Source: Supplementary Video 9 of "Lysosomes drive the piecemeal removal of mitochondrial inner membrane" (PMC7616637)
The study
The authors use high-resolution Airyscan fluorescence imaging of cultured cells, mainly immortalized mouse embryonic fibroblasts, to study how the inner mitochondrial membrane is remodelled and whether lysosomes and the ESCRT membrane-scission machinery have a part in it.

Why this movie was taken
It is one of two live recordings made to follow the ESCRT protein Tsg101 together with mitochondria and lysosomes. Cells express Tsg101-GFP (green). Mitochondria are labelled with MitoTracker CMXRos (magenta), which marks the inner membrane; lysosomes are loaded with fluorescent dextran (blue). No drug treatment or knockdown is mentioned. There are three panels of the same field, with no printed labels; from their colours they appear to be, left, the merge; middle, MitoTracker alone in a heat-map colour scale (dark = low, yellow/white = high); right, Tsg101-GFP alone. Images were taken every 5 s; there are 27 frames, with no printed clock or scale bar. The exact cell line is not stated for this movie; mouse embryonic fibroblasts are likely.

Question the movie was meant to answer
Where and when does Tsg101 signal appear relative to the mitochondria and lysosomes, and does the shape or position of the MitoTracker signal change over the same period?

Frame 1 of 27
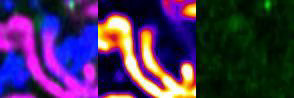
This is a small patch of cytoplasm in which mitochondrial tubules lie among lysosomes. Each mitochondrion has an outer membrane enclosing a folded inner membrane, which carries respiration and is marked here by MitoTracker. Lysosomes, filled with endocytosed dextran, digest material delivered by endocytosis or autophagy. Tsg101 belongs to ESCRT-I, which in other settings sorts ubiquitinated cargo and helps recruit ESCRT-III, whose filaments constrict and cut membrane necks that bud away from the cytosol, for example into endosomes or lysosomes. The experiment asks whether Tsg101 gathers where a lysosome meets a mitochondrion, and whether the inner membrane changes shape there.

At the start, one tubule ends in a smooth, blunt tip with a small lysosome capping it, and a larger lysosomal mass lies along its flank. At this resolution their closeness suggests contact but cannot prove it. MitoTracker is continuous to the tip, dimming slightly over its end, with no bud or detached piece of inner membrane at the lysosome. A neighbouring mitochondrion bends into a loop. Tsg101-GFP is mostly diffuse, as expected for a largely cytosolic pool; its one bright punctum sits away from the capped tip. A faint, broad Tsg101 patch also lies beside the capping lysosome, in the gap facing the looped mitochondrion. It stands clearly above the patchiness elsewhere in the cytosol, so some Tsg101 is probably already there, either loosely gathered or carried on a structure out of focus.

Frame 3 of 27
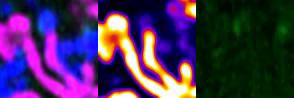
Over these 10 s the lysosome stays at the mitochondrial tip while other organelles around it shift, which favours a held contact over a chance overlap. The lysosome now overlaps the tip less and sits end to end with it, and the tip keeps its smooth, blunt outline. A very dim MitoTracker haze has become clearer within the lysosome. It could be inner-membrane material already inside, or dye taken up by the lysosome or out-of-focus signal; no bud or neck connects it to the tubule.

Tsg101 is still mostly diffuse. The bright punctum is gone by the next frame, as if it dispersed or left the focal plane. The faint Tsg101 patch at the capping lysosome weakens and spreads in the middle frame, but then tightens into a weak focus on the lysosome's side near the tip. Its return to one site in three frames argues for real Tsg101 there rather than noise, though a structure hovering just out of focus would look the same. Another weak focus, at the edge of the larger lysosomal cluster, is seen only once. The looped mitochondrion extends its lower arm with no Tsg101 focus there, probably ordinary mitochondrial motility.

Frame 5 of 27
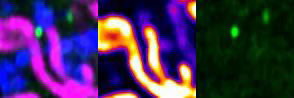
Tsg101 now shows as a bright focus at the edge of the tip-capping lysosome, in the narrow gap beside the shoulder of the looped mitochondrion. It goes from a faint signal near this site to a compact punctum within 5 s, already at full brightness when it appears, then persists for another frame, shifting slightly toward the capped tip and overlapping the dextran less. This strengthens the case for Tsg101 at the lysosome. Local ESCRT-I assembly is possible, but on EGF-carrying endosomes Tsg101 builds up slowly and gradually (PMC6062606), so so sudden an onset fits at least as well with a Tsg101-bearing endosome moving in or coming into focus. A second, weaker punctum appears away from both the lysosome and the bright tubules, so Tsg101 foci are not exclusive to this contact.

The capped mitochondrial tip leans, but its MitoTracker stays about as bright as before and no bud or detached piece is visible. The looped mitochondrion rounds out, its arms enclosing a dimmer centre, and the stretch below its shoulder stays continuous. These changes look like ordinary mitochondrial remodelling, with no clear link yet to the Tsg101 focus.

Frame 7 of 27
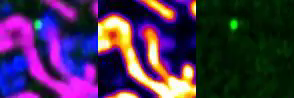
Tsg101 now holds as a compact focus through the whole interval, so this is a lasting assembly or a carrier docked nearby rather than a flicker. It first moves along the lysosome's side away from the mitochondrial tip, with little dextran overlap, then stays there as the lysosome comes alongside and overlaps it again. That fits attachment at the lysosome's edge, though a neighbouring endosome remains possible. The weaker second focus has vanished.

The lysosome slides from end-on to partly flank the tip, which widens and leans toward it. MitoTracker dims over a growing stretch of the tip while the shaft stays bright. Local loss or rearrangement of inner membrane, a drop in membrane potential, or defocus could explain this; the tubule's base is also dim, and no bud or neck is visible.

A separate mitochondrion enters, then its faint outer stretch disappears, leaving a blunt end, probably through retraction or a shift in focus. No Tsg101 focus marks that end.

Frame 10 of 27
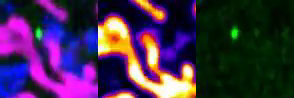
The Tsg101 focus, the lysosome and the mitochondrial tip now behave like a linked group. Over these 15 s, the focus stays compact at the lysosome's edge, and in the last step all three shift toward the tubule's base while the looped mitochondrion's crest stays put. Whole-field drift would not do this, so the attachment case grows stronger. Dextran overlap weakens at the end, however, so a tethered endosome beside the lysosome remains possible.

The capped tubule shortens as its dim basal stretch contracts, probably by retraction into the bright mitochondrial mass. Its tip stays dimmer than its shaft, without a visible bud or scission. The looped mitochondrion's descending shoulder also dims, so dimming is not unique to the lysosome contact.

The faint MitoTracker haze redistributes with the flanking lysosomes as they rearrange. Lysosomes on the far side of the looped mitochondrion hold at least as much dextran but less than half the haze, so dextran bleed-through alone is unlikely. The haze may be ingested inner membrane, dye taken up by some lysosomes, or blur from mitochondria above or below. Weak Tsg101 specks over the lysosomes flicker singly and are not established recruitment.

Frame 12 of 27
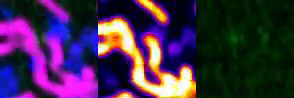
The compact Tsg101 signal is lost within 5 s, after roughly 30 s of nearly constant brightness beside the lysosome, leaving a faint, spread patch that stays near the capped tip in both frames. On EGF-carrying endosomes Tsg101 comes and goes in slow, gradual waves (PMC6062606), so a loss this abrupt fits a small Tsg101-bearing endosome slipping out of the focal plane better than ESCRT-I dispersing into the cytosol, though neither is shown. The mitochondria stay sharp, but the capped tip and the looped mitochondrion's shoulder both brighten in the same step, so a slight change of depth here is plausible.

The loss coincides with no visible scission. The tip stays blunt and its MitoTracker partly recovers, without a bud or detached piece, so any inner-membrane cut is either below resolution or has not happened. The lysosome remains at the tip but shifts away from the shaft, so contact outlasts the compact focus. A neighbouring mitochondrion's end extends to the lysosome's far side.

The looped mitochondrion's arms spread apart as its shoulder recovers. Such quick recovery suggests that the dimming reflected movement or focus rather than lasting membrane loss.

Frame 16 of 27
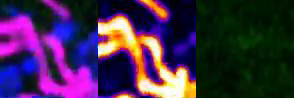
The capped mitochondrion now turns its tip away from the lysosome and reaches the descending arm of the looped mitochondrion. Over 20 s the tip hooks sideways, and in the last two frames its MitoTracker signal meets the arm's. This could be docking before fusion or simple overlap, since nothing here shows that the membranes have joined or mixed contents. The lysosome stays beside the outer bend, so its association has shifted from the tip to the tubule's flank.

The tubule's narrow, dim base thickens and brightens, and MitoTracker recovers along much of the bent end. The earlier dimming therefore need not mean lasting inner-membrane loss; movement or focus could explain it. Conversely, the looped mitochondrion's arm thins and dims but remains continuous. A small lysosome becomes clear beside it, without a Tsg101 focus.

Tsg101 never becomes compact here, yet a faint patch remains near the bending tip in every frame and weakens toward the end. It always stands above the patchiness elsewhere, so some Tsg101 probably stays at this site, either as a remnant of the earlier focus or as the same structure held out of focus. The bending proceeds without a compact assembly, but not clearly without Tsg101. No bud or detached inner membrane is visible.

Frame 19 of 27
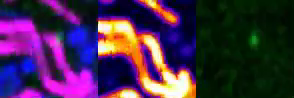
Tsg101 becomes compact again, this time against the outer bend of the formerly capped mitochondrion. Faint patches near the bend give way to a bright punctum within 5 s, overlapping the MitoTracker edge on the side facing the lysosome. This may be new gathering, but because Tsg101 was already faintly present at the bend, the same structure returning to focus would look alike. Over the next 5 s it dims by about a quarter and shifts along the mitochondrial edge toward the bent end.

In that same step the lysosome pulls away and opens a gap, yet the punctum stays beside the mitochondrion. This weakens the earlier case for attachment to the lysosome, at least while the punctum sits here. It could be ESCRT-I on the mitochondrial surface, perhaps recruited while the lysosome was close, or a small Tsg101-bearing endosome.

The mitochondrion stays smooth and continuous beneath the focus, with no resolvable bud or scission. Its bent end still meets the looped mitochondrion's arm, without evidence of fusion. The neighbouring mitochondrion's end extends with the departing lysosome, suggesting that those two may be tethered or moving along the same track.

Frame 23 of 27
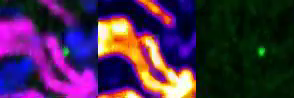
Tsg101 persists as a compact assembly and travels along the mitochondrion's outer flank, from the bend toward the tubule's base. For the first 5 s it stays near the bend. It then brightens and moves down the shaft while overlapping the MitoTracker edge, and over the last 10 s slips outward into the narrow gap facing the lysosome. The shaft barely moves, so the focus is not simply carried with it. Such travel fits a small Tsg101-bearing endosome as well as, or better than, ESCRT-I fixed at one membrane neck; brightening could reflect added protein or better focus.

The lysosomes close the earlier gap, so their separation was temporary and the focus again lies between the two organelles. MitoTracker stays continuous along the flank, without a resolvable bud or detached fragment following the focus. The looped mitochondrion's enclosed centre fills in as its arms draw together, probably ordinary remodelling, while the neighbouring mitochondrion's end retracts slightly and dims.

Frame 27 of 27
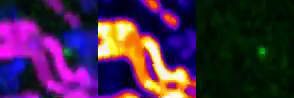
Tsg101 now stops travelling and holds in the gap between the mitochondrial flank and the lysosome. Over 20 s it makes only small back-and-forth shifts along the lysosome's edge, with variable dextran overlap, and dims gradually throughout. This fits a focus tethered at the interface, either an ESCRT-I assembly or a docked Tsg101-bearing endosome. The slow decline could be gradual release of ESCRT-I, as occurs on endosomes (PMC6062606), or slow defocus or bleaching; the focus is still present at the end.

The inner membrane facing the focus stays smooth and continuous, without a visible bud. The bent tip still abuts the looped mitochondrion, but fusion remains unproven. At the tubule's base, a dim space opens within the bright mass over the last 5–10 s, probably as packed tubules part.

The neighbouring mitochondrion fades along its length while a waist in it dims further, until its MitoTracker signal breaks into two stretches in the final frame, without a Tsg101 focus there. Fission, inner-membrane constriction or defocus could explain this; the general fading makes defocus a serious possibility. Thus Tsg101 holds at this interface, but no resolvable inner-membrane scission is linked to it here.

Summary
Mitochondria, lysosomes and Tsg101 repeatedly meet here, but no resolvable inner-membrane cutting follows. ESCRT-I, which contains Tsg101, helps recruit membrane-scission filaments in other settings. At 0 s, Tsg101 is mostly diffuse, with one bright punctum away from the tubule whose tip a lysosome caps and a faint patch beside that lysosome. At 15 s, a compact focus appears at the lysosome's edge. It stays near the tip, almost constant in brightness, as the lysosome slides to flank it, then drops abruptly at 50 s to a faint patch. The lysosome remains, so close association outlasts the compact focus.

From about 55 to 75 s, the capped tip bends away and meets the looped mitochondrion's arm; fusion is unproven. The faint Tsg101 patch lingers near the tip until, at 85 s, a compact focus shows at the bend. It stays by the mitochondrion when the lysosome withdraws at 90 s, then travels along the flank. After the lysosomes return, it holds between the two organelles from 110 s to 130 s, slowly dimming. The tubule's inner membrane remains continuous, while a neighbouring mitochondrion's fading signal splits in the final frame.

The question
This movie answers partly. It shows where and when compact Tsg101 appears: at the lysosome's edge near the mitochondrial tip (15–45 s; frames 4–10), then at the mitochondrion's lysosome-facing flank (from 85 s; frames 18–27). Between them a faint patch persists at the tip, so the two foci may be one structure moving in and out of focus. Foci also occur elsewhere (frames 1 and 5), so the site is not exclusive.

MitoTracker does change. The tip dims from about 25 to 45 s, while the first focus is present, and begins to recover as that focus is lost. The looped mitochondrion's shoulder brightens in the same step, however, so a slight shift in depth could link the two. The tip bends mainly while no compact focus is present (frames 12–16), and no bud or released fragment is resolved at either focus. The neighbour's split in frame 27 has no Tsg101 focus. One field cannot establish causation, distinguish ESCRT-I assembly from a Tsg101-bearing endosome, or exclude scission below resolution.

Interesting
1. The first Tsg101 focus switches on and off within 5 s, and the second travels along a nearly stationary mitochondrial shaft. On EGF-carrying endosomes Tsg101 comes and goes gradually (PMC6062606), so both behaviours suggest an endosome moving through the focal plane rather than a complex fixed at a membrane neck. The movement is clear; its identity is uncertain. Fast z-stacks of Tsg101 with early and late endosome markers and the ESCRT-III protein CHMP4B would help, as would correlative electron microscopy.

2. Faint MitoTracker signal lies within the lysosomes near the capped tubule and redistributes with them, while similarly dextran-rich lysosomes across the looped mitochondrion show less than it. Dextran bleed-through alone is therefore unlikely, but mitochondrial material, free dye and out-of-focus mitochondria all remain possible. Confidence that it is mitochondrial is low to moderate. Single-label controls and a genetically encoded inner-membrane tag, with and without Tsg101 depletion, would test this.

3. The looped mitochondrion's descending arm is dimmer than the adjacent tubule at 90 and 130 s, though both start bright. This could mean thinning, uneven membrane potential or a shift in depth. The dimming is clear but its cause is not. Fast z-stacks combining a reversible potential dye with a potential-independent matrix marker would separate these.

